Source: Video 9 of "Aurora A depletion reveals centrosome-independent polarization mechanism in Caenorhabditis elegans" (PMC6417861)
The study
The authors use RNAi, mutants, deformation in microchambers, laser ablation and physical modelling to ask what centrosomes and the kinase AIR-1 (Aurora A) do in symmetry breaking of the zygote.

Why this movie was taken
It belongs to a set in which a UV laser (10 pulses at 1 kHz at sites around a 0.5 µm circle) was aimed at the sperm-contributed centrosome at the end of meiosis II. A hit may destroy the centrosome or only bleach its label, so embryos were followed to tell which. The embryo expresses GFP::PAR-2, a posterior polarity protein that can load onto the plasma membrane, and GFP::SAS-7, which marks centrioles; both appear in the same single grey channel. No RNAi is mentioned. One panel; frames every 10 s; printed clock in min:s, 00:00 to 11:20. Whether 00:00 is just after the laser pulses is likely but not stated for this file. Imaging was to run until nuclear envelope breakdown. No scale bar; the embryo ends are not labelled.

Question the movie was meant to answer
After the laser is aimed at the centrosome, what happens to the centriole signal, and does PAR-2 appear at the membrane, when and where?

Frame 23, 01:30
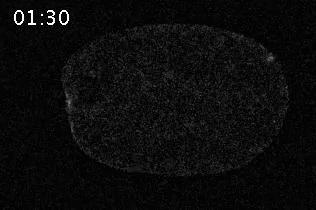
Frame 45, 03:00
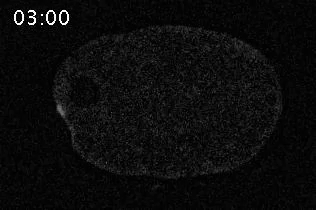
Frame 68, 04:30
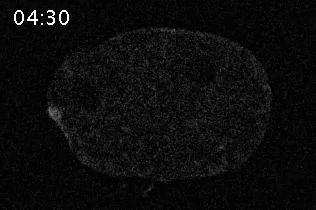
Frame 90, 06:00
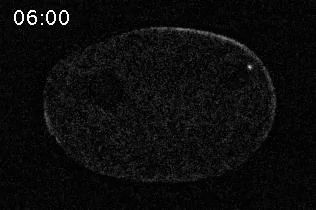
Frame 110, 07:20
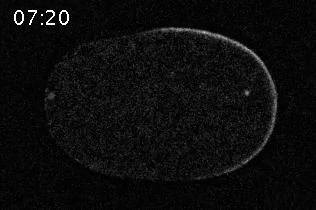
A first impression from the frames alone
The PAR-2 loading site and sperm pronucleus move together toward the pole, so the domain's start site is not fixed. Frames: the compact PAR-2 cluster lies on the lateral flank at 03:50. The patch of strongest signal is then nearer the posterior pole at 04:50, 05:10 and 05:30, and the centriole candidate emerges beside it and is nearer still at 06:00. The GFP-excluding sperm pronucleus shifts the same way, while the cell outline hardly drifts. From cluster to centriole candidate the shift is roughly a fifth of the cell length. The earlier notes treat the 05:00 loading as a return to the same stretch. It may instead be one moving, centrosome-linked site that is lost to view at 04:30. Known: the sperm pronucleus can move to the nearer pole with cytoplasmic flow while polarity forms. Inference: the failed first patch and the stable domain could be one travelling cue. The lateral membrane it has passed keeps PAR-2, so loading would outlast the passing centrosome.

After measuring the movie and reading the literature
Sperm nucleus slides poleward while PAR-2 domain spreads
In this one worm embryo the sperm nucleus and its centriole move from the side of the egg toward the nearest end while the polarity protein PAR-2 loads, but PAR-2 spreads over the stretch they leave and around the pole instead of travelling with them, which resembles a known self-correction that the source paper shows in another embryo.

The first reader proposed that the PAR-2 loading site and the sperm pronucleus move together toward the posterior pole. What counts against this comes first. In 7 of 7 time points at which the centriole can be located, PAR-2 beside it is below the maximum of the flank. In 3 of 3 time points from 05:40 to 06:00 the PAR-2 maximum is 42-80 px from the pronucleus. The tests a travelling cue really needs, 3D tracking and separate colours, cannot be run on this file.

The movement of the pronucleus is real in this one embryo. It appears as a dark disc that shifts about 48 px, 20% of cell length, between 03:50 and 06:00 (rank correlation -0.83 over 14 points). The cell edges move at most 7 px. A centriole spot emerges beside it at 05:30 and goes on toward the pole until 07:30. Its recovery fits bleaching without destruction.

PAR-2 only partly follows. The first cluster shifts slightly, from median arc 120 to about 110 px from the pole, then fades; at 04:30-04:40 the weak maximum lies farther from the pole, at 147. From 04:50 to 05:30 the maximum shifts from 102 to 82 and stays within 6-16 px of the pronucleus in 5 of 5 points. This is the best support for the reader's idea (permutation p = 0.017), but the window was chosen after looking and the shift depends on settings. Later the upper edge of the domain advances little while the other edge sweeps around the pole, from arc 26 to -160. The domain is centred mainly by one-sided spreading, and PAR-2 remains where the pronucleus has left. An earlier isolated spot at arc 50 shows that such spots need not mark the cue.

In other movies the joint shift is seen in 0 of 3. In control Video 1 the centrosome also moves poleward before PAR-2 spreads. With the centrosome destroyed (Video 8), the right-end domain starts around the pole.

The source paper calls Video 9 a regular posterior domain, and shows an off-pole start, centrosome trajectory and correction to the pole in another control embryo, with a plot and a simulation. Later work names this axis convergence. A 2020 paper on streaming that drifts the polarity cue is cited but could not be read.

I read this as ordinary off-pole symmetry breaking with correction (about 75%). The driver and any laser effect are untested. What is left is a brief first cluster, lost before stable loading, in one embryo.

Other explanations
1. One travelling centrosome-linked loading site, lost to view at 04:30 (first reader): about 10%. For: PAR-2 maximum within 6-16 px of the pronucleus in 5 of 5 points at 04:50-05:30, permutation p = 0.017; cluster median arc 120 to about 110 at 03:40-04:20. Against: window chosen after the fact, settings-dependent; weak maximum back at arc 147 at 04:30-04:40; separation of 42-80 px in 3 of 3 points at 05:40-06:00; lower PAR-2 beside the centriole in 7 of 7.
2. The 03:30-04:20 patch is a separate transient (fold, ruffle or cortical cluster) with no causal link to the later domain: about 45%, compatible with the best explanation. For: thick, inset; another isolated spot at arc 50 earlier. Against: it lies within 5-15 px of the nearest pronuclear arc.
3. Focus change or cell rolling causes the apparent shift: about 15%. For: spots come and go between frames; only one published plane or projection. Against: left-end spot and outline stay put; rolling about the long axis would not move contents along it.
4. Whole-cell drift: cannot account for 48 px at 03:50-06:00, when edges move at most 7 px. It is real before 03:30, centroid x 175 to 161.

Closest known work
PMC6417861 (source, opened): nearest. Same off-pole start, centrosome trajectory and relaxation of the domain to the pole, in a different control embryo without laser. Not in it: a transient early cluster, or a track for Video 9.
PMC13630317 (opened in passages; printed later than the source): names this 'axis convergence', centrosomes and smooth domain moving to the nearest pole after lateral symmetry breaking; embryo with PAR-2, SAS-7 and NMY-2, plus a mechanical model. No laser and no lost first patch in the passages read.
PMC7848089 (review, opened in passages): the paternal pronucleus approaches the posterior pole during symmetry breaking. It cites Kimura and Kimura 2020, 'Cytoplasmic streaming drifts the polarity cue' (PMC7521852, not available); by title that is a travelling cue, but the content was not read.
PMC3510043 (opened in passages): centrosome-to-cortex distance matters for polarity; nothing on this drift.
What is left as new: only the brief first cluster and its loss, in 1 embryo, cause unknown.

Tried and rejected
The angular kymograph compressed the flank and was replaced by arc-length kymographs. The first dark-disc tracker locked onto the bright cortex and was replaced by one that masks the rim; positions after 06:00 are not trusted (z below 2). My earlier claim that the first cluster stays put was too strong: under six settings its median arc goes 120 to about 110. My earlier smooth pronuclear arcs used some positions smoothed by eye; automatic ones are noisier. Column-wise PAR-2 centre of mass is biased by domain growth. A faint spot at (193,86), 04:10, was rejected as an early centriole: z 5.9, other noise maxima reach 7.8. Video 1 arc values before 04:30 are dominated by the centrosome and were not read as PAR-2.

